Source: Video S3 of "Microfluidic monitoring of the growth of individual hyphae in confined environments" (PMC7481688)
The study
The authors culture two filamentous fungi, the soil isolate Talaromyces helicus and the model species Neurospora crassa, in a PDMS-on-glass chip. Two chambers are joined by 50 parallel microchannels, each 10 µm wide and 5.8 µm deep. Mycelium is seeded in one chamber; the other can be perfused with glucose mineral medium or left static. Growth is compared with that on agar plates.

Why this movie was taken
It is a time-lapse of one field of parallel microchannels, which run horizontally, with chamber openings at the sides. The images are unstained, transmitted-light greyscale, so no colour or marker reports anything. The species is not labelled; fine hyphae suggest T. helicus (2 to 5 µm wide), but this is unsure. Whether the chip was perfused is not stated. The paper's imaging interval is 10 min for T. helicus and 5 min for N. crassa; no clock is printed. Scale bar 50 µm.

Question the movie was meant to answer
How do hyphae behave in narrow straight channels over time, and do neighbouring channels behave alike?

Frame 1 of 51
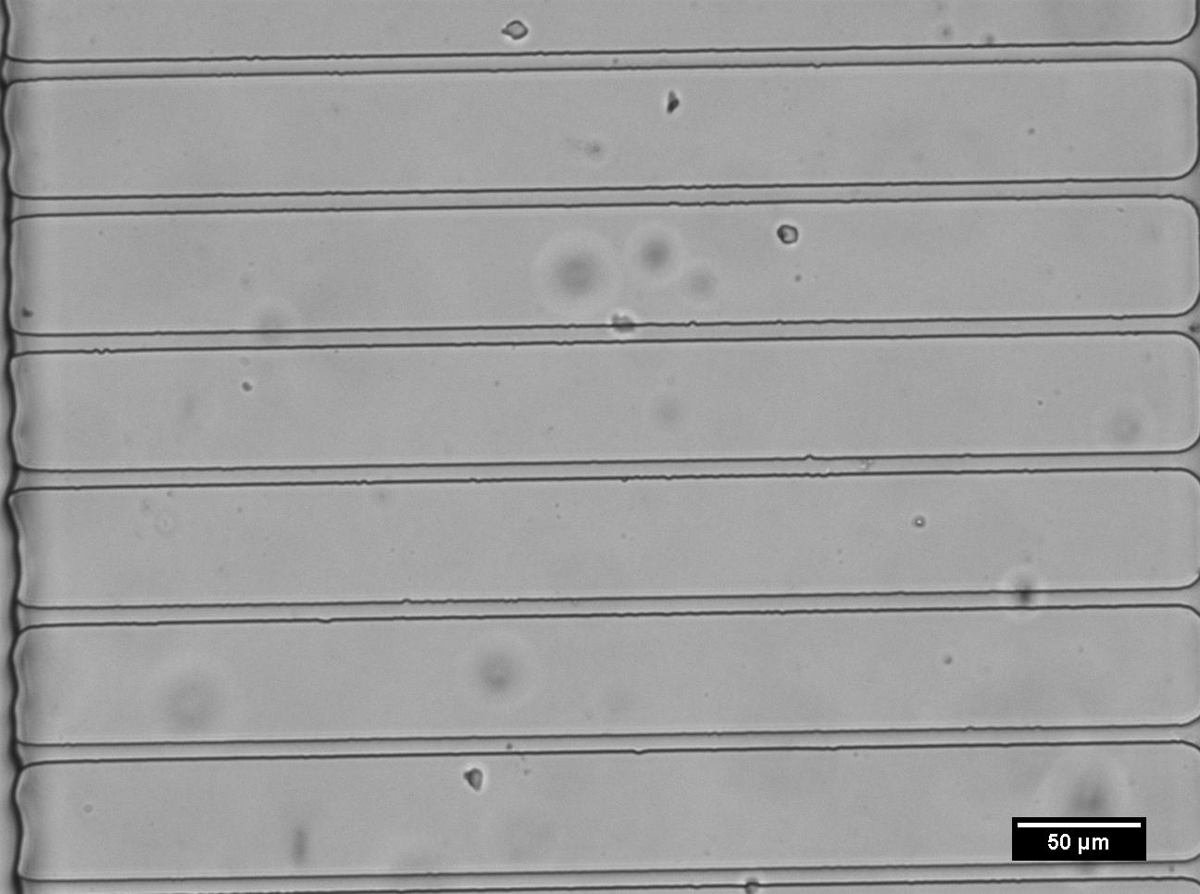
The system is a filamentous fungus about to explore a set of identical narrow passages. A hypha is a walled tube that lengthens only at its tip: secretory vesicles travel along the cytoskeleton, gather at the apex (in many fungi in a cluster called the Spitzenkörper) and deliver membrane and wall-building enzymes, while turgor pushes the soft new wall outward. Behind the tip the wall stiffens, septa divide the tube, and cytoplasm flowing from the older mycelium supplies the apex. Branches set up new tips.

Each channel is the narrow strip between two close parallel lines, nominally 10 µm wide but nearer 7 µm by the scale bar; the broad blocks between are solid PDMS, closed to hyphae. A tip that enters therefore has little choice but to run along the channel, and a side branch would soon meet a wall. Because the channels are separate and nearly alike, they act as replicates: differences in entry time, speed or branching would have to come from the individual hyphae or their local supply from the colony.

For now the fungus has not visibly reached this field. The seven channels show no continuous hypha, tip or septum, only a few specks, so the colonising front is presumably still in the seeded chamber, though the frame does not show which side that is.

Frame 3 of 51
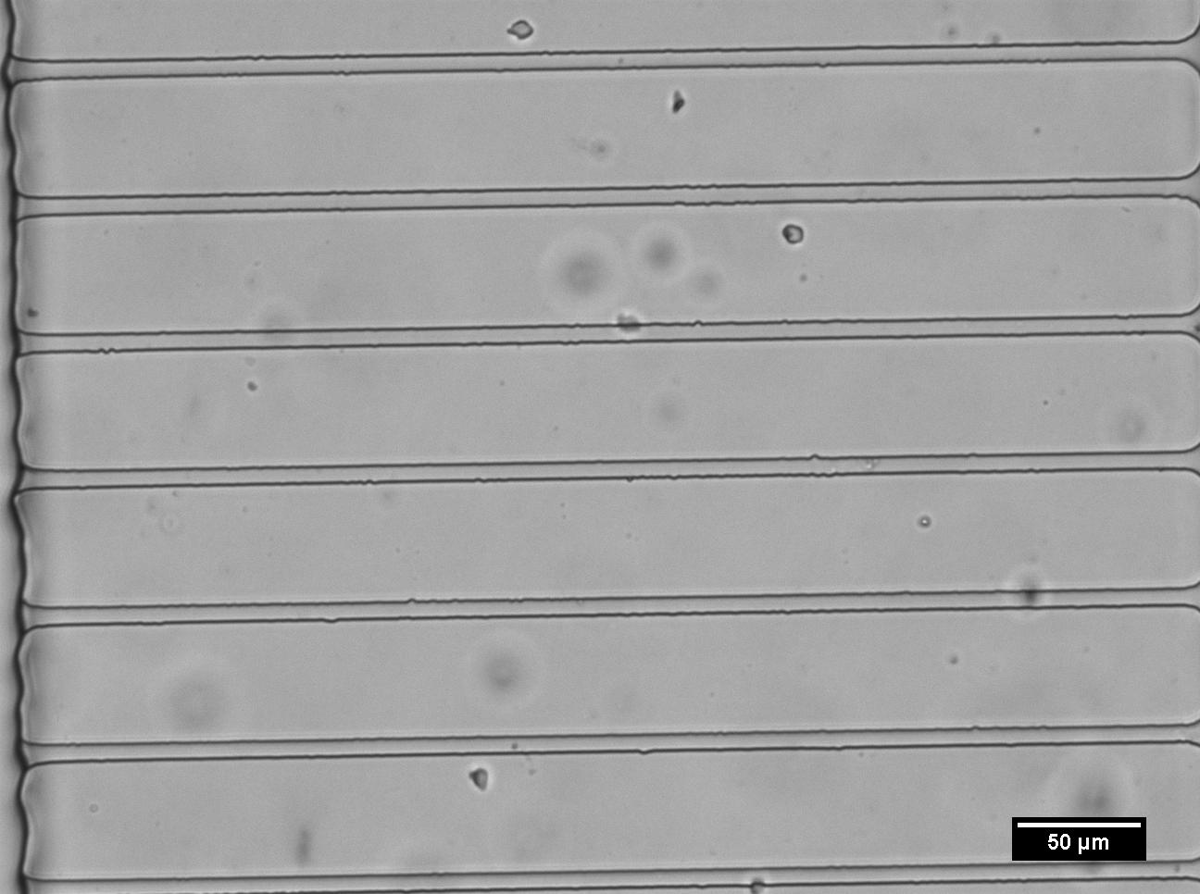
The fungus has still not visibly entered these channels: no tip has appeared at either end of the passages, and no hyphal wall or septum lies inside them. The channel walls and specks have all shifted together by the same small amount, which is stage drift rather than growth or flow.

If the paper's intervals apply, only 10 to 20 minutes have passed, so this short wait says little about the colony's vigour. The leading tips are probably still extending or branching in the seeded chamber outside the view, and each must meet a narrow opening before it can enter. A delay before growth resumes after seeding would look the same here. None of the specks has swollen or put out a germ tube, so nothing suggests growth starting from within the field, though the interval is too short to rule out dormant spores.

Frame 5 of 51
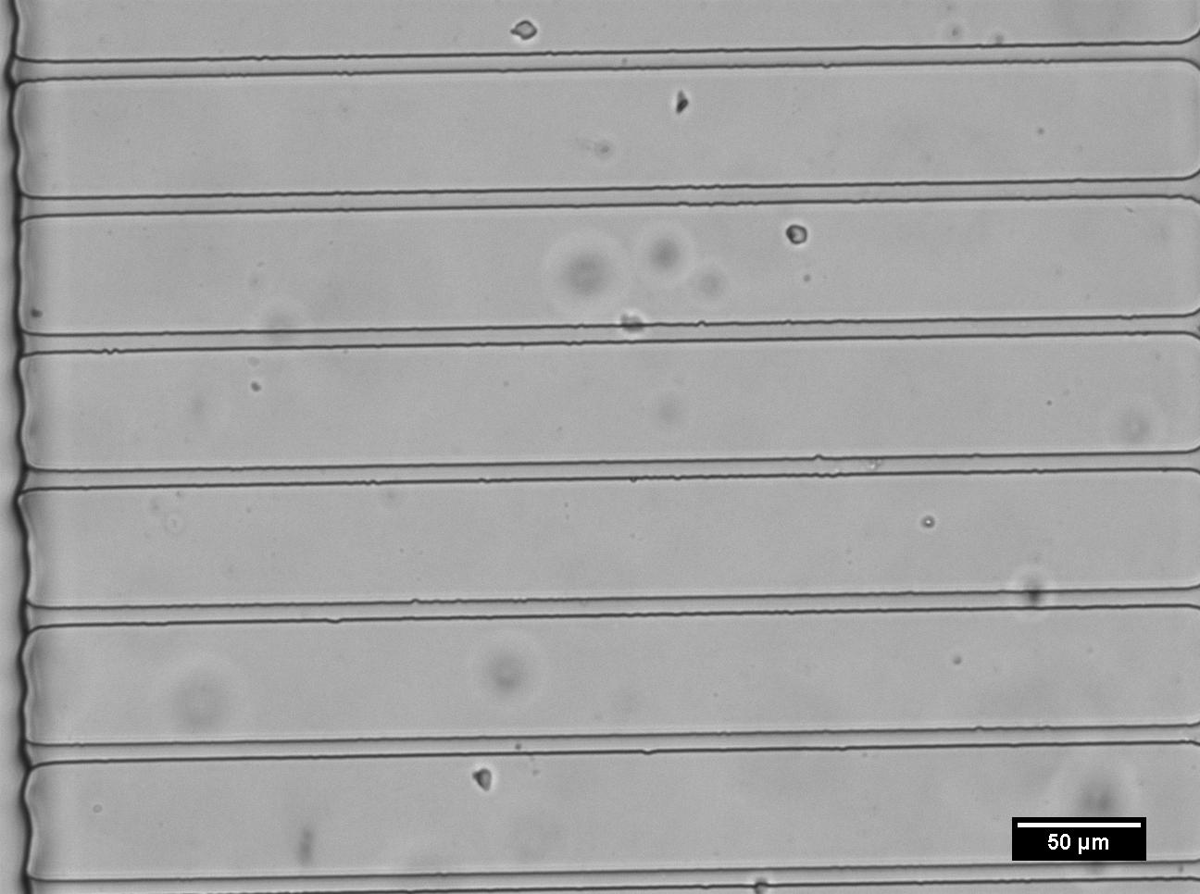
The channels are still uncolonised: no tip has crossed either row of openings, and none of the passages contains a hyphal wall, septum or branch. At the paper's intervals, another 10 to 20 minutes have passed. In other chips, young *Neurospora* hyphae extend at about 150 to 250 µm an hour (PMC8092280), so one that had entered early in this interval should already reach tens of micrometres along a channel. A slower, finer hypha just inside an opening would be harder to see.

All the channels being empty means there is no difference between neighbours to compare yet. The fungus is probably still growing toward the openings out of view, though a lag after seeding remains possible.

The earlier caution about dormant spores needs narrowing: most of the larger specks lie over solid PDMS rather than in the channels, so they are poor candidates for starting growth there.

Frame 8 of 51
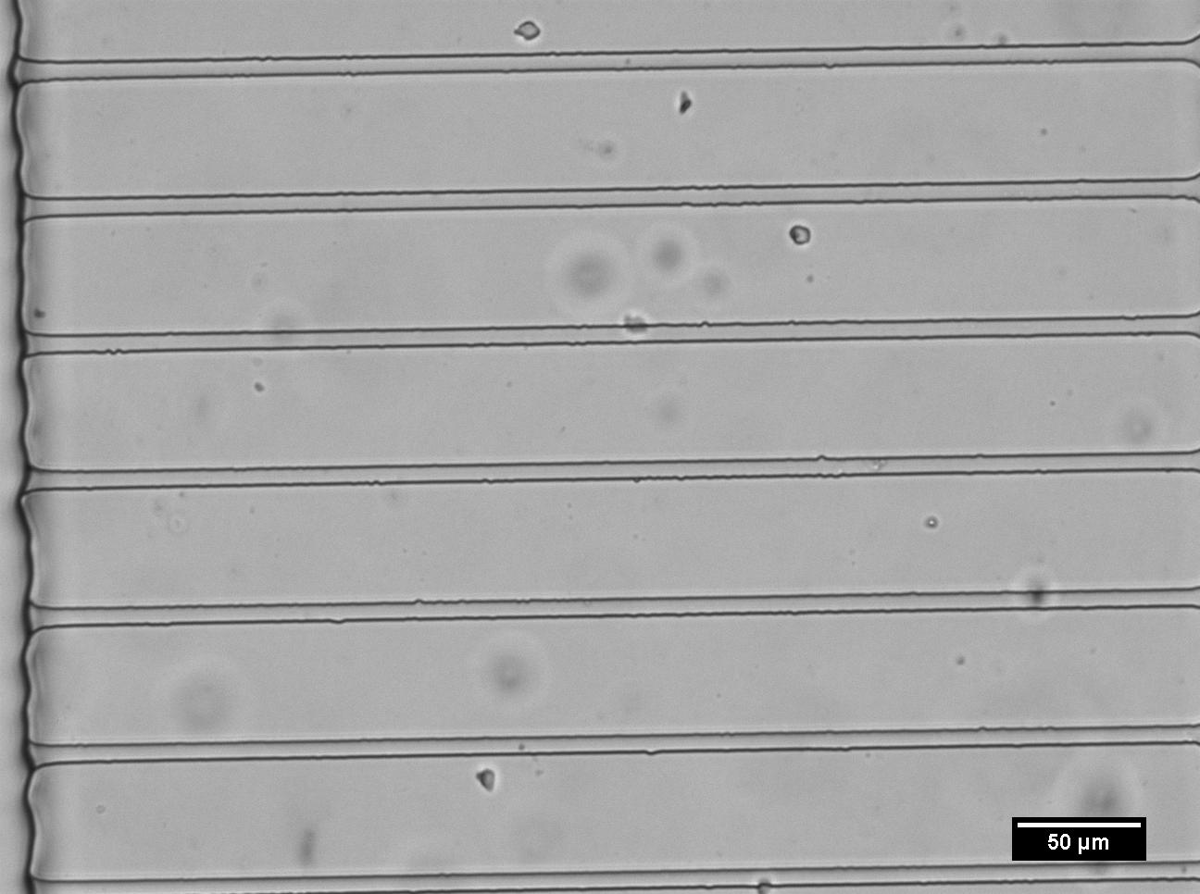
The fungus still has not visibly entered the field: every channel remains free of tips, hyphal walls and septa, and the only movement is a slight shared shift of the whole chip. At the paper's intervals this stretch adds 15 to 30 minutes, making 35 to 70 since the first frame.

Each passage is roughly 480 µm long, so even a slow hypha growing about 1 µm a minute, if it had entered early in this interval, should now reach 15 to 30 µm past an opening. Its absence makes recent, overlooked entry less likely, and a delay upstream more so. The tips are probably still approaching the openings out of view, or the mycelium is recovering from transfer; these frames cannot separate the two. No speck has germinated, so any colonisation will most likely come from the seeded mycelium.

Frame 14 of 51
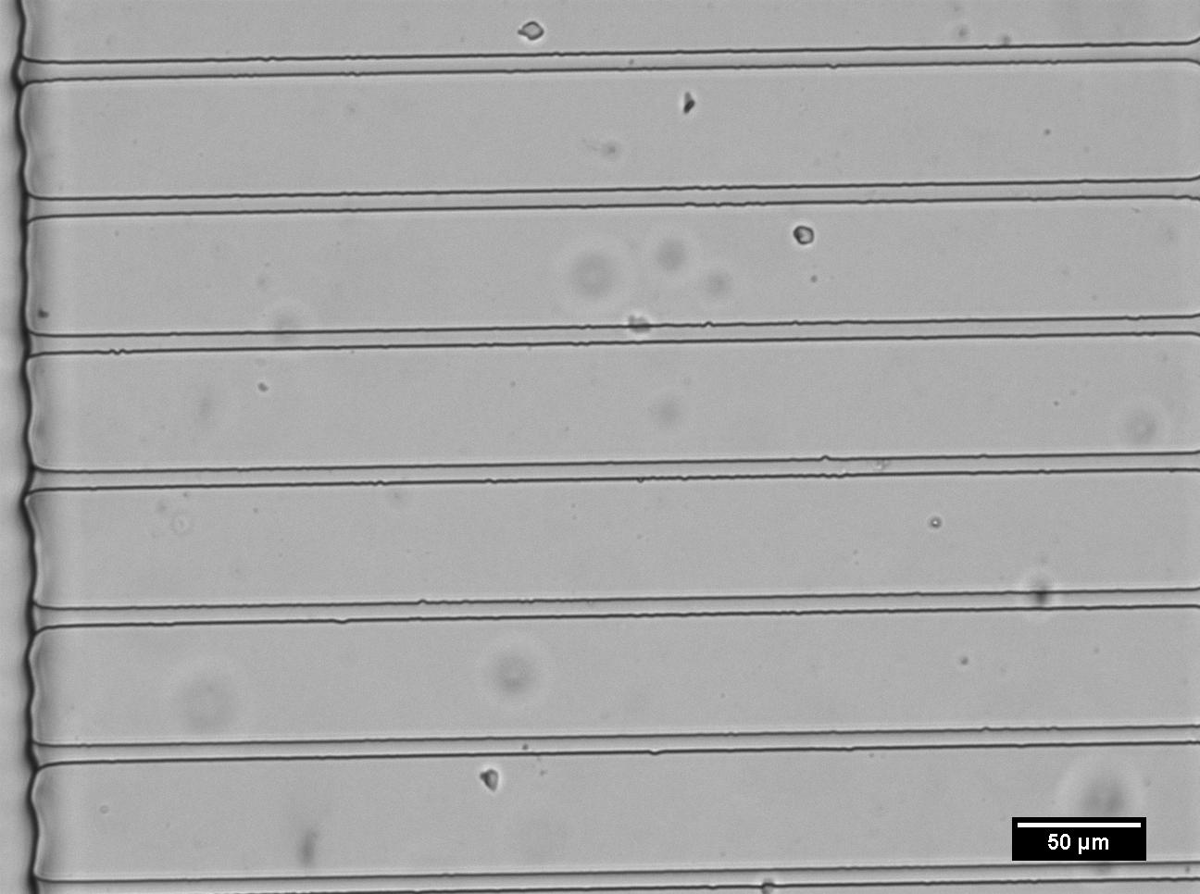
The fungus is still outside these channels: no tip, hyphal wall or septum has appeared in any passage, and the slight shift is again shared by the whole chip. At the paper's intervals this adds 30 to 60 minutes, making roughly 65 to 130 since the first frame.

A hypha could not have passed through unnoticed, because an advancing tip leaves its walled tube behind it, and no such tube is present. The channels have therefore probably been empty throughout, so the wait reflects events upstream. The mycelium may be rebuilding polarised tips after transfer, or its tips may still be crossing the chamber and searching for the openings. The wait says nothing about how close they now are: only a thin strip of the left chamber is in view, and the right-hand openings have slid out of it, so a front could be just outside.

The specks remain unswollen and without germ tubes, which further weakens the idea that growth will start from within the field.

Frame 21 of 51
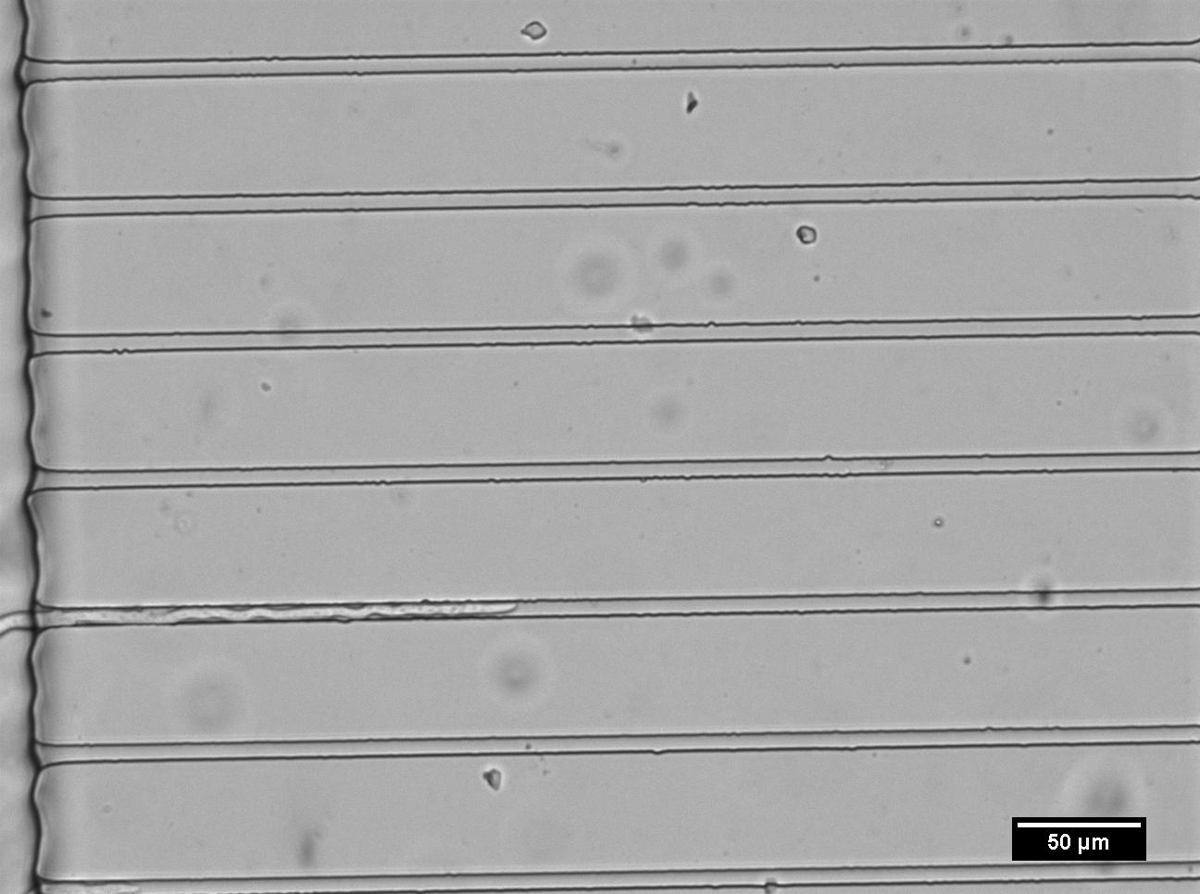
The fungus has now entered from the left-hand chamber, so that is the likely seeded side. One hypha bends into a channel mouth around frame 16, and by frame 21 its tip lies about 200 µm inside. It advances at 31 to 43 µm per frame, or 3 to 4 µm/min at 10-min intervals. That is about 190 to 260 µm an hour, close to young *Neurospora* hyphae in other chips (150 to 250 µm an hour, 3 to 4 µm wide; PMC8092280). *T. helicus* colonies on agar spread more slowly, reaching only 25 to 33 mm across in a week (PMC8471979). Pace therefore leans toward *Neurospora*, and a tube about 4 µm wide fits either, so the species stays open.

Behind the tip the tube weaves between the walls and keeps its bends, as expected if only the apex lengthens and the wall behind it sets. The tip probably meets a wall at a shallow angle, glances off and crosses over. No branch or septum is clear.

Neighbours already differ: the lowest channel has held a second hypha since frame 20, now about 45 µm inside, while the others remain empty, probably reflecting which tips happened to find an opening.

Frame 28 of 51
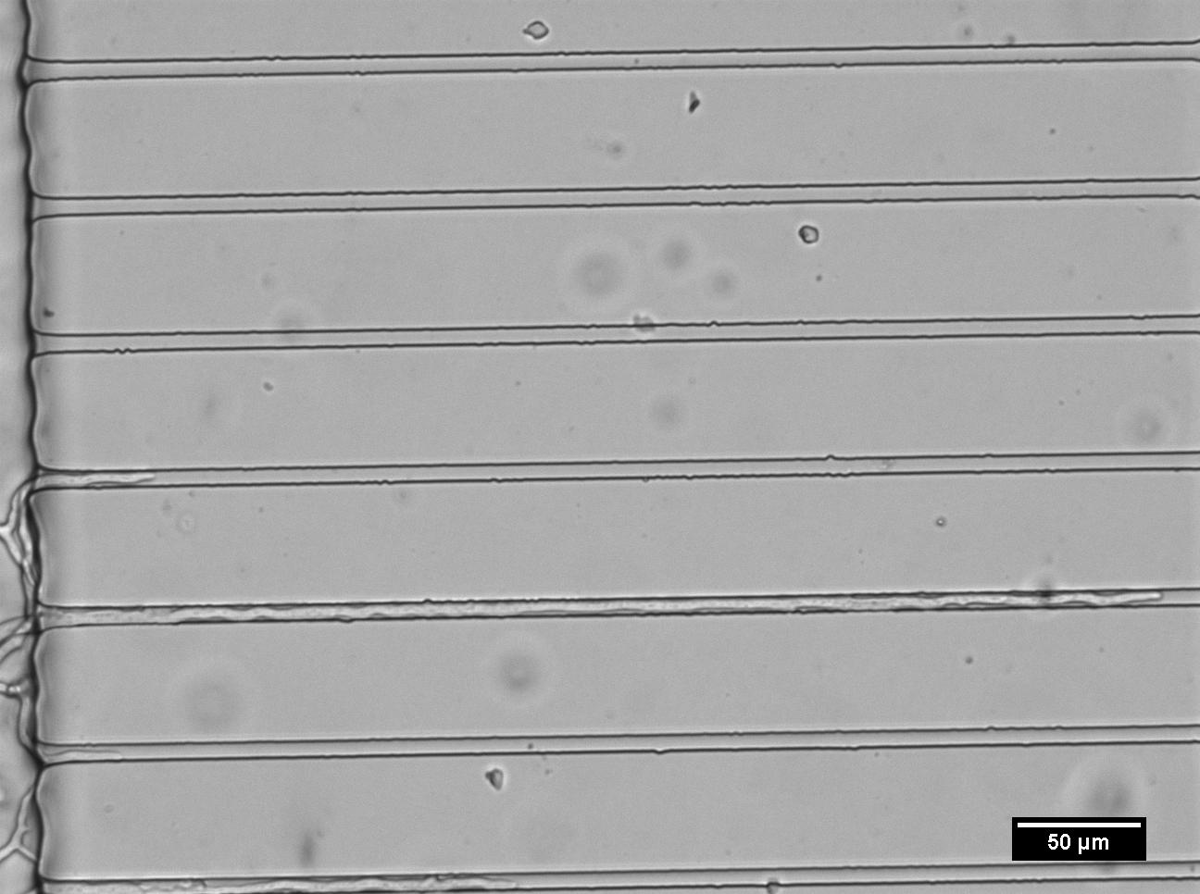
The colony is now spreading from one colonised passage into several, because tips blocked by the chamber wall branch and follow it to the next opening. One hypha meets the wall below the occupied mouth around frame 22 and is forked by frame 23; another touches the wall above it at frame 25 and is forked by frame 26. From these points, tubes run along the wall and enter the channels on either side at frames 27 and 28. A third arrives lower down and forks by frame 28. In *Neurospora*, near head-on contact with a wall dissolves the Spitzenkörper and splits the tip into two daughters that follow the obstacle (PMC6613077); the same is probable here, though branching already under way would look similar.

The leading hypha keeps 35 to 44 µm per frame and has nearly crossed the view, so confinement has not slowed it; no branch is clear behind it. The hypha in the lowest channel advances unevenly, at 13 to 26 µm per frame and then about 31 in the last interval. Identical channels thus differ in speed as well as entry time, probably reflecting each tip's cytoplasmic supply. The three uppermost channels are still empty.

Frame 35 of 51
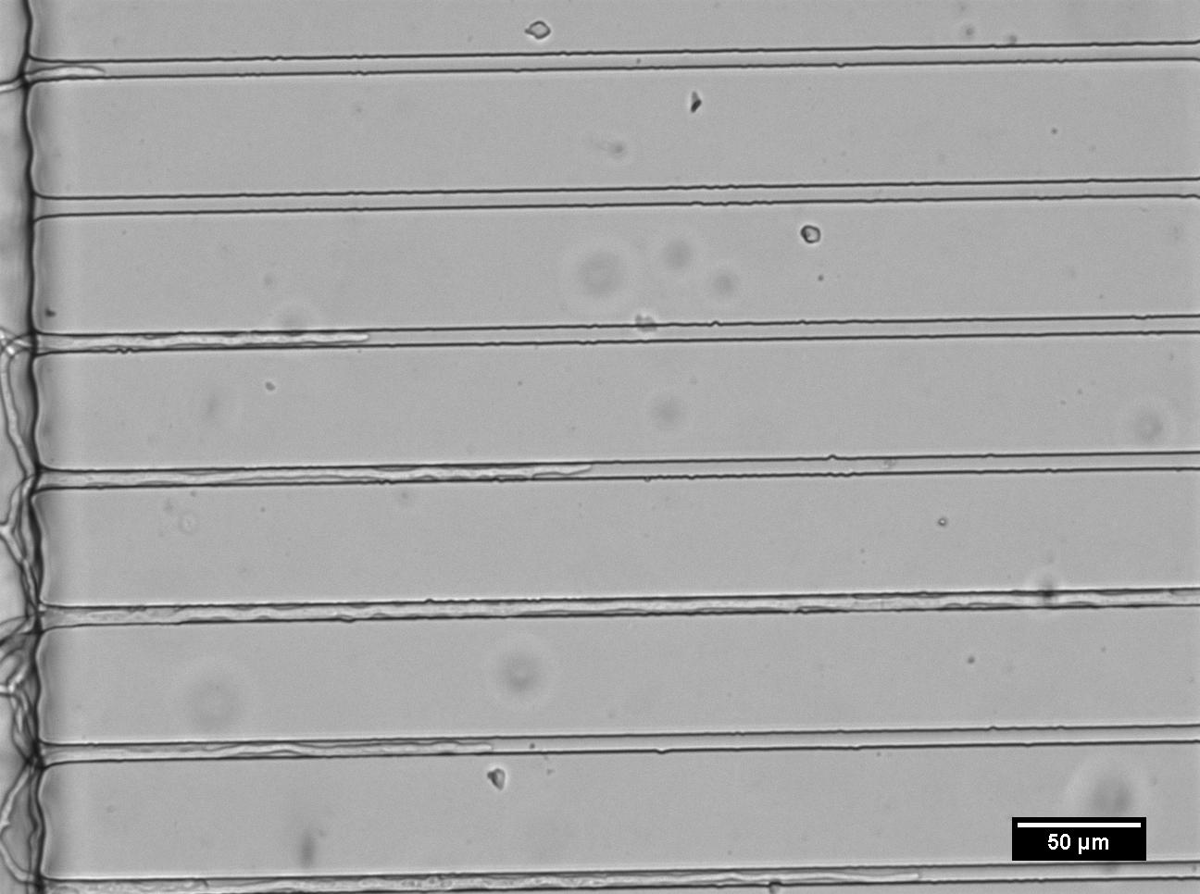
The colony is taking over the row of channels by two routes. From the fork at the chamber wall, a tube climbs past the next mouth at frame 29, follows the wall and turns into the third channel from the top by frame 31. Wall-following thus carries growth from one opening to the next. The topmost channel gains its hypha separately: a tip arrives from the open chamber and enters around frames 34 to 35, skipping the channel below, which is still empty.

The leader left the view at about frame 29. The four measurable followers average about 20 to 27 µm per frame, roughly 2 to 3 µm/min at 10-min intervals, against its 31 to 44. Branches probably share the parent's supply of cytoplasm and vesicles. The pace also varies together: all four gain little between frames 33 and 34, and the upper three rebound at once, suggesting a shared influence from the colony, or an uneven imaging interval. The lowest hypha falls to about 12 µm per frame as rounded bodies, probably vacuoles, become plain along its older part.

Behind their tips the tubes widen: the leader's core broadens from about 3.4 to 4.3 µm, so the wall stops lengthening before it stops yielding sideways. No side branch is clear inside any channel.

